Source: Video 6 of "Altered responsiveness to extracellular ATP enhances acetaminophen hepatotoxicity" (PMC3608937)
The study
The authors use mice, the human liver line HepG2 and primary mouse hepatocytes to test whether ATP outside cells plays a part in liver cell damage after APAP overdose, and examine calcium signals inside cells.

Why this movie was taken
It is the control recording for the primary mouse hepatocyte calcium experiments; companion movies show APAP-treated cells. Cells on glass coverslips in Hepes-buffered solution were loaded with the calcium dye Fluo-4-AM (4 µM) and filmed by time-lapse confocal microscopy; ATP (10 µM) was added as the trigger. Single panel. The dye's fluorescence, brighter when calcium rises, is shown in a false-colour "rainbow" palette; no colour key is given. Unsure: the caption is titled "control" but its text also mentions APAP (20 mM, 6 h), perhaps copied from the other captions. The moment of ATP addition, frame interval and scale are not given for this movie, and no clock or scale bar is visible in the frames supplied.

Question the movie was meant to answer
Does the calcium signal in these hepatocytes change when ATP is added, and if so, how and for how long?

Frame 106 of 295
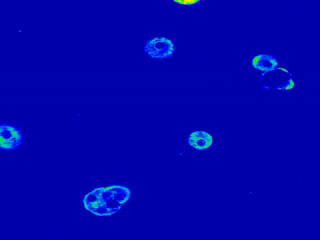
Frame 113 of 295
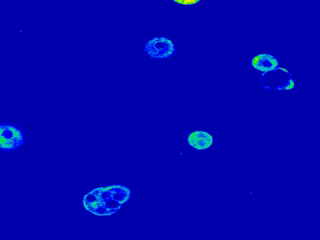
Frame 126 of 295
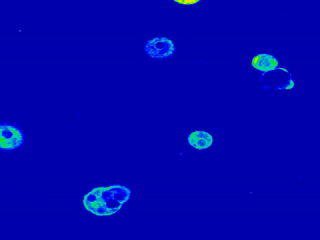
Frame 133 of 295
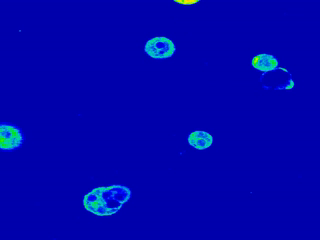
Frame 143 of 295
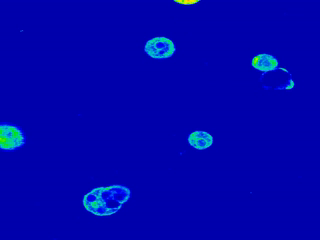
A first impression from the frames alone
The order of onsets does not fit a single straight ATP front or isotropic relay from the first responder. Seen: onset runs from the small cell, to the intact pair cell, to the larger lobe and left-edge cell at about the same time, to the upper cell last. A front from the lower right could order four of the five, but I found no straight-front direction that also puts the left-edge cell before the upper cell. Relay of ATP from the small cell is also awkward: the pair cell and upper cell lie about equally far from it, yet the upper cell starts much later. Inference: cell-intrinsic latency (receptor number, IP3 sensitivity, zonal origin) contributes, on top of any mixing delay. Caveats: only five cells, a gradual and moving left-edge cell, and coarse distinct-image sampling. Curved or turbulent mixing remains possible.

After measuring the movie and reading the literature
Liver cells answer ATP one by one
After ATP was added, five liver cells in one recording lit up one after another over roughly ten seconds in an order that no single straight wave explains exactly, but with so few cells most random orders would also fail, so the cause stays open.

Whether these cells differ in delay or simply met ATP at different times cannot be settled here: no tracer, repeat pulse, inlet reversal or blocker in untreated cells was recorded.

What is seen is solid. Five hepatocytes answer one ATP addition one after another. The file repeats each image, leaving 118 distinct ones. The small cell crosses half its rise at image 41.8, the pair cell at 45.0, the larger lobe at 49.2, the left-edge cell at 50.4 and the upper cell at 52.4. Four of five rises are abrupt; the left-edge cell is gradual and noisy, and at low thresholds its rank shifts. Two non-responding regions only fade, which argues against a focus or display jump.

The reader's geometry is right. In 12 of 12 onset definitions no straight-front direction gives the exact order. Simple relay from the first cell also fails: cells 91, 96 and 97 pixels away start 3.2, 7.4 and 10.6 images later, and the farthest cell is not last.

But the inference is weak. Only 20 of 120 orders of these positions fit any straight front, so 83% of random orders would fail, and one direction already gets nine of ten pairs right. A straight front with about three images of delay per cell, or irregular mixing, remains possible.

The companion movies, all APAP-treated, lean towards cell delays without proving them. Responders are staggered in 3 of 3; in the 2 testable ones (16 and 8 cells) there is no significant plane (p = 0.19, 0.20) and no clustering (p = 0.41, 0.70), while a tidy synthetic front was detected. Against this, onset trends with height in S9 (p = 0.06) and rises with distance from the first cell in both (rho about 0.45, p = 0.10 and 0.29); and 14 of 16 cells in S9 fall within about five images. First rises start on different sides in three cells, but hepatocyte waves begin apically, so this says little about arrival.

My conclusion: cell-specific latency on top of uncontrolled mixing, about 55%; mixing alone about 40%. Receptor number, IP3 sensitivity and zone are untested.

Fig 5C already plots the stagger, without order being discussed in the passages read. The nearest known work calls onset latency part of a cell's fingerprint; delayed and absent responders occur under laminar ATP perfusion. Only the ranking of five cells is left as new, and it is too small to carry a claim.

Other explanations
1. Uneven, curved or turbulent ATP arrival alone: about 40%, untested. For: the passages read describe no perfusion or mixing; seconds are a usual mixing time (knowledge); one front direction gets 9 of 10 pairs right; the weak spatial trends in S9 and S10 listed above. Against: no significant planar front or clustering in 2 of 2 movies, which turbulence could evade.
2. Straight front plus cell delays of about 3 images: not excluded and counted inside the best explanation. Only a straight front with no cell delay is rejected, in 12 of 12 definitions, for 5 cells.
3. Isotropic relay of ATP from the first responder as main driver: under 5%. Against: 3 of 4 later cells are at 91-97 px but start 3.2, 7.4 and 10.6 images later, and the 143 px cell precedes the 97 px one. For: positive but non-significant distance trend in S9 and S10. Flow-carried relay is not excluded.
4. Focus, bleaching, splice or display artefact making the order: under 3%. Two non-responding regions fade smoothly through the onsets. Frame repeats limit precision to about one image.

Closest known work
Nearest: PMC3903530 (opened): individual cells show characteristic, reproducible calcium responses including onset latency, called fingerprints; pattern variability tied to PLC-beta and IP3 production. Same: unequal latency under a shared stimulus. Differs: HeLa, histamine, repeated stimuli.
PMC3608937 (source, opened): same experiment; staggered traces plotted in Fig 5C; spatial order not analysed.
PMC4387530 (opened): urothelial monolayer in laminar ATP perfusion has immediate, delayed and absent responders, called intrinsic variability. Same: ATP, Fluo-4. Differs: confluent urothelium, controlled flow.
PMC6180170 (opened): heterogeneous, zonally ordered hepatocyte calcium waves in perfused mouse liver under vasopressin; cites asynchronous spikes that do not spread once contacts are disrupted. Differs: intact tissue, no ATP latency ranking.
PMC4250053 (opened): 20 uM ATP gives apical-to-basal waves in rat hepatocytes. Differs: cells not ranked.
Left as new: only the ranking of 5 cells in one field against straight-front and relay geometry, which has too little power to establish anything.

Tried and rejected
Four thresholds by three pixel sets: order non-linear in 12 of 12, though lobe and left-edge cell swap and concordance falls to 7 or 8 of 10 at low thresholds. Onset against cell size: rho 0.45, p = 0.08 (S9) and 0.43, p = 0.29 (S10): same sign, not significant. Onset against distance from first responder: rho 0.45, p = 0.10 and 0.46, p = 0.29. Onset against vertical position: rho -0.48, p = 0.06 (S9) and -0.36, p = 0.39 (S10). Automatic segmentation in S9 and S10 may merge or split touching cells. Later dips in S10 coincide in 4 of 4 regions measured, including an emptied ring-like cell, and S9 has one such dip: they look like focus or stage disturbance, so only first rises were used. Not run: curved-front fit, noisier synthetic front, HepG2 onset maps.

